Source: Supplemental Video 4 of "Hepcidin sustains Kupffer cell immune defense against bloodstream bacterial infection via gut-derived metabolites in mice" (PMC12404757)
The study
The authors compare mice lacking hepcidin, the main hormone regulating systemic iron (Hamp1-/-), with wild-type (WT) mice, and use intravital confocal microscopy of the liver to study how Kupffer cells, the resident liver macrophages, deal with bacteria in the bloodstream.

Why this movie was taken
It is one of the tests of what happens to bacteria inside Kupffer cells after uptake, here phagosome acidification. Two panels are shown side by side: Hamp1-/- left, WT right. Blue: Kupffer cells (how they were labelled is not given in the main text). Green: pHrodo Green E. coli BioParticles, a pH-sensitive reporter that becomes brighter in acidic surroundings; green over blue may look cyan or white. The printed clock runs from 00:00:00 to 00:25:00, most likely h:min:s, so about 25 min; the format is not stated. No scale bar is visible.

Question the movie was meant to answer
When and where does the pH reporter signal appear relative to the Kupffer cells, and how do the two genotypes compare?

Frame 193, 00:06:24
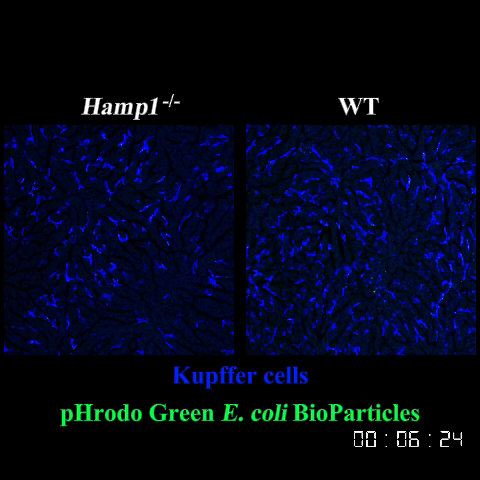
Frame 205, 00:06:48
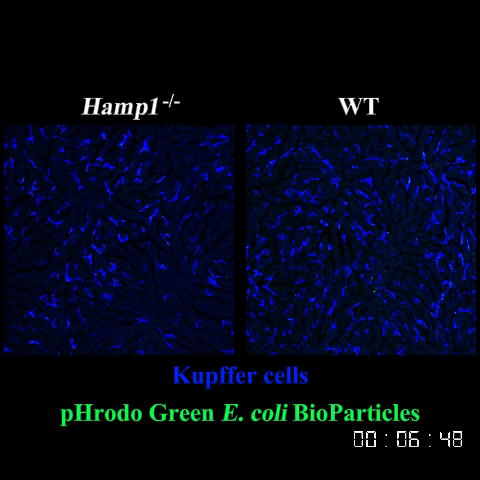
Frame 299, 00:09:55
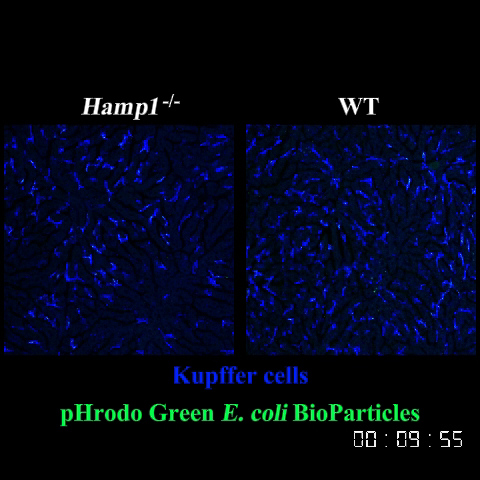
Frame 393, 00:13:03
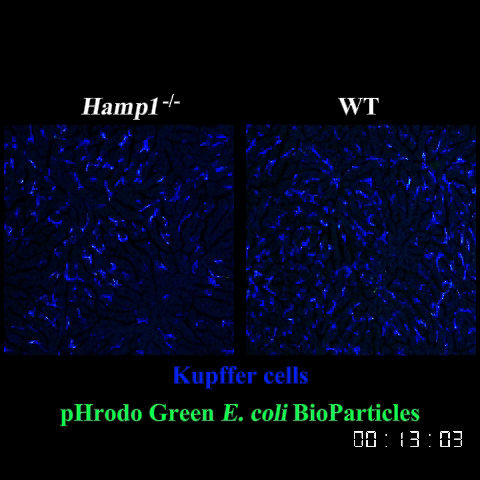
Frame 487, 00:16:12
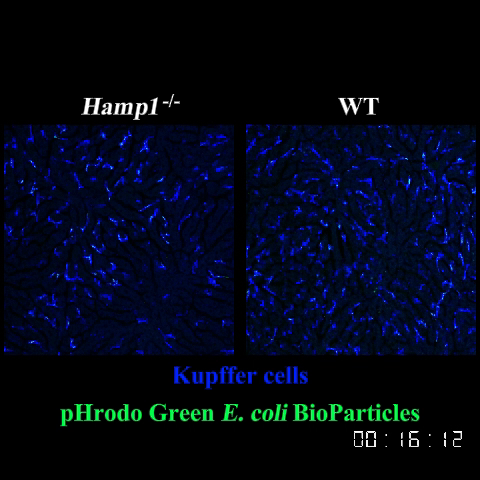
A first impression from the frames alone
Hamp1-/- Kupffer cells acidify killed E. coli at least as well as WT per labelled cell, unlike the weak live E. coli signal in the companion movie. Both livers brighten with a similar time course. WT has more total signal but also more labelled macrophage area. Per labelled cell or area, Hamp1-/- matches or exceeds WT: about three-quarters of labelled cells respond by the end, against nearly three-fifths in WT. The notes report much less live E. coli signal on Hamp1-/- Kupffer cells in the companion movie. One inference is that hepcidin loss affects something needed for live or intact bacteria (capture receptors, complement opsonisation, flow), or total macrophage number, but not acidification itself. Alternatively, fewer macrophages may share a similar dose, raising the load per cell and hiding a modest pH defect. There is one field per genotype.

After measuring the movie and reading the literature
Hepcidin-less liver macrophages still acidify killed bacteria
In one field per genotype, liver macrophages from a mouse without hepcidin lit up an acid-sensing dye on killed E. coli at least as often as normal ones (101 of 139 cells against 130 of 231), matching the equal acidification the paper already plots, while the idea that only capture of live bacteria fails is untested and the paper's own movies disagree on it.

Two decisive tests cannot be run on these files: there is no pH-insensitive dye to separate particle load from pH, and live and killed bacteria were never given to the same animal. What follows is limited to one field per genotype.

Kupffer cells catch bacteria from flowing blood, engulf them and acidify the phagosome. The movie asks whether acidification fails without hepcidin. It does not appear to. After about five quiet minutes both livers brighten almost linearly to the last frame, half-times 14.3 min (Hamp1-/-) and 13.5 min (WT), and nearly all green lies on labelled cells. By the end 101 of 139 Hamp1-/- cells respond against 130 of 231 WT cells, a direction that survives every threshold tried. I would not claim 'better'. Field totals are equal or slightly higher in WT (ratio 0.93 or 0.85), responders are similarly bright, the per-cell bootstrap includes 1, and among the largest objects WT responds more often (97% of 36 against 85% of 13). The Hamp1-/- field has about half the labelled area, yet the paper counts equal cell numbers across mice (Fig 2D), so the excess is probably a property of this field.

The paper already reports the main result. The text states no significant difference in acidification and cites this movie; Fig S6B plots equal MFI for individual mice. The authors conclude that capture, not intracellular killing, is impaired.

What remains is the inference that killed particles are handled normally while live bacteria are not. Two of four labelled movies fit: s099 and s100 show five- to six-fold less signal per labelled area in Hamp1-/-. One shows equal cell fractions: s102, about 38 of 103 against 64 of 179, with less signal per area. One is reversed: in s103 untreated controls about 104 of 183 Hamp1-/- cells carry E. coli against 50 of 192 WT, opposite to the paper's own Fig 3B averages. Single fields therefore vary more than the average deficit of about one third (read off Fig 2B). The authors also used heat-inactivated E. coli when showing that IPA boosts Hamp1-/- macrophage uptake, which argues against a live-only mechanism.

A gap remains. Others use pHrodo signal in Kupffer cells as an uptake readout (PMC7880414), so equal MFI means either normal uptake and pH or offsetting differences. Nothing I read in the paper separates these. The finding is correct and published; the cause and the live-selective reading are untested, and the latter is unlikely on this evidence.

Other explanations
1. Higher load per cell hides a modest pH defect. For: near-equal total over fewer labelled cells. Against, weakly: similar peak per responder, equal MFI across mice; neither normalises load. About 15%.
2. Field sampling or labelling makes the Hamp1-/- per-cell excess. For: equal cell numbers across mice; labelled area also low in Hamp1-/- in s099, s100, s102. Against: the excess in fraction survives every threshold and the bootstrap. About 75% for the excess itself.
3. Live-selective capture defect. For: s099 about 59 of 143 Hamp1-/- cells against 142 of 225 WT, on-cell signal per area 3.9 against 19.8; s100 about 43 of 161 against 120 of 204, 0.53 against 3.34. Against: s103 untreated controls, start-time mask, about 104 of 183 Hamp1-/- cells against 50 of 192 WT (57% against 26%; 73% against 30% with the end mask); s102 freshly prepared dye-labelled E. coli, about 38 of 103 against 64 of 179 (though 3.1 against 5.3 per area); IPA raised uptake of heat-inactivated E. coli-GFP by Hamp1-/- BMDMs. About 12%.
4. Assay sensitivity. The average capture deficit is only about one third (about 0.46 against 0.67 bacteria per cell, read off Fig 2B), which one pHrodo field could miss. About 50% as the reason the assays look discordant.
Rivals overlap; probabilities need not sum to one.

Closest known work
Nearest: PMC12404757 (source; opened passages, Figs 2, 3, S6): same assay, same genotypes, same conclusion. Left as new: only the responding-cell fraction and the uneven live-bacteria fields.
PMC7880414 (opened, passages): pHrodo E. coli signal in Kupffer cells by intravital imaging, used as confirmation of reduced uptake in drug-injured liver; same probe and cell, opposite result, other model.
PMC9657905 (opened, passages): i.v. pHrodo E. coli in burned mice, acidification impaired and drug-restored; flow cytometry.
PMC5556331 (opened, passages): hemojuvelin-null macrophages take up heat-killed E. coli normally but clear bacteria poorly; peritoneal cells in vitro, a killing rather than capture defect.
PMC9589056 (opened, passages): IPA raises macrophage uptake of FITC-labelled E. coli.
PMC13722319 (opened, passages, review): no hepcidin or dead-bacteria passage returned.

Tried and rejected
Segmentation or threshold choice as cause of the per-cell excess: direction survives, size varies, and the largest WT objects respond more often. Chance overlap by flipping: low. Drift, saturation, duplicates: none explains the result. Live deficit normalised to labelled area: survives in s099 and s100. Second live E. coli movie: reverses with start, median and end masks and by eye; whether the panel labels are right could not be checked. In the same movie the antibiotic-treated panels show similar fractions (38% Hamp1-/-, 40% WT, start mask) but less signal per area in Hamp1-/- (2.96 against 5.64). OxyBURST green per area in s102 is equal (1.25 each). Searches 22-25, 32, 33, 36 returned no other study of Hamp1-/- Kupffer cell acidification, which is weak evidence of absence.

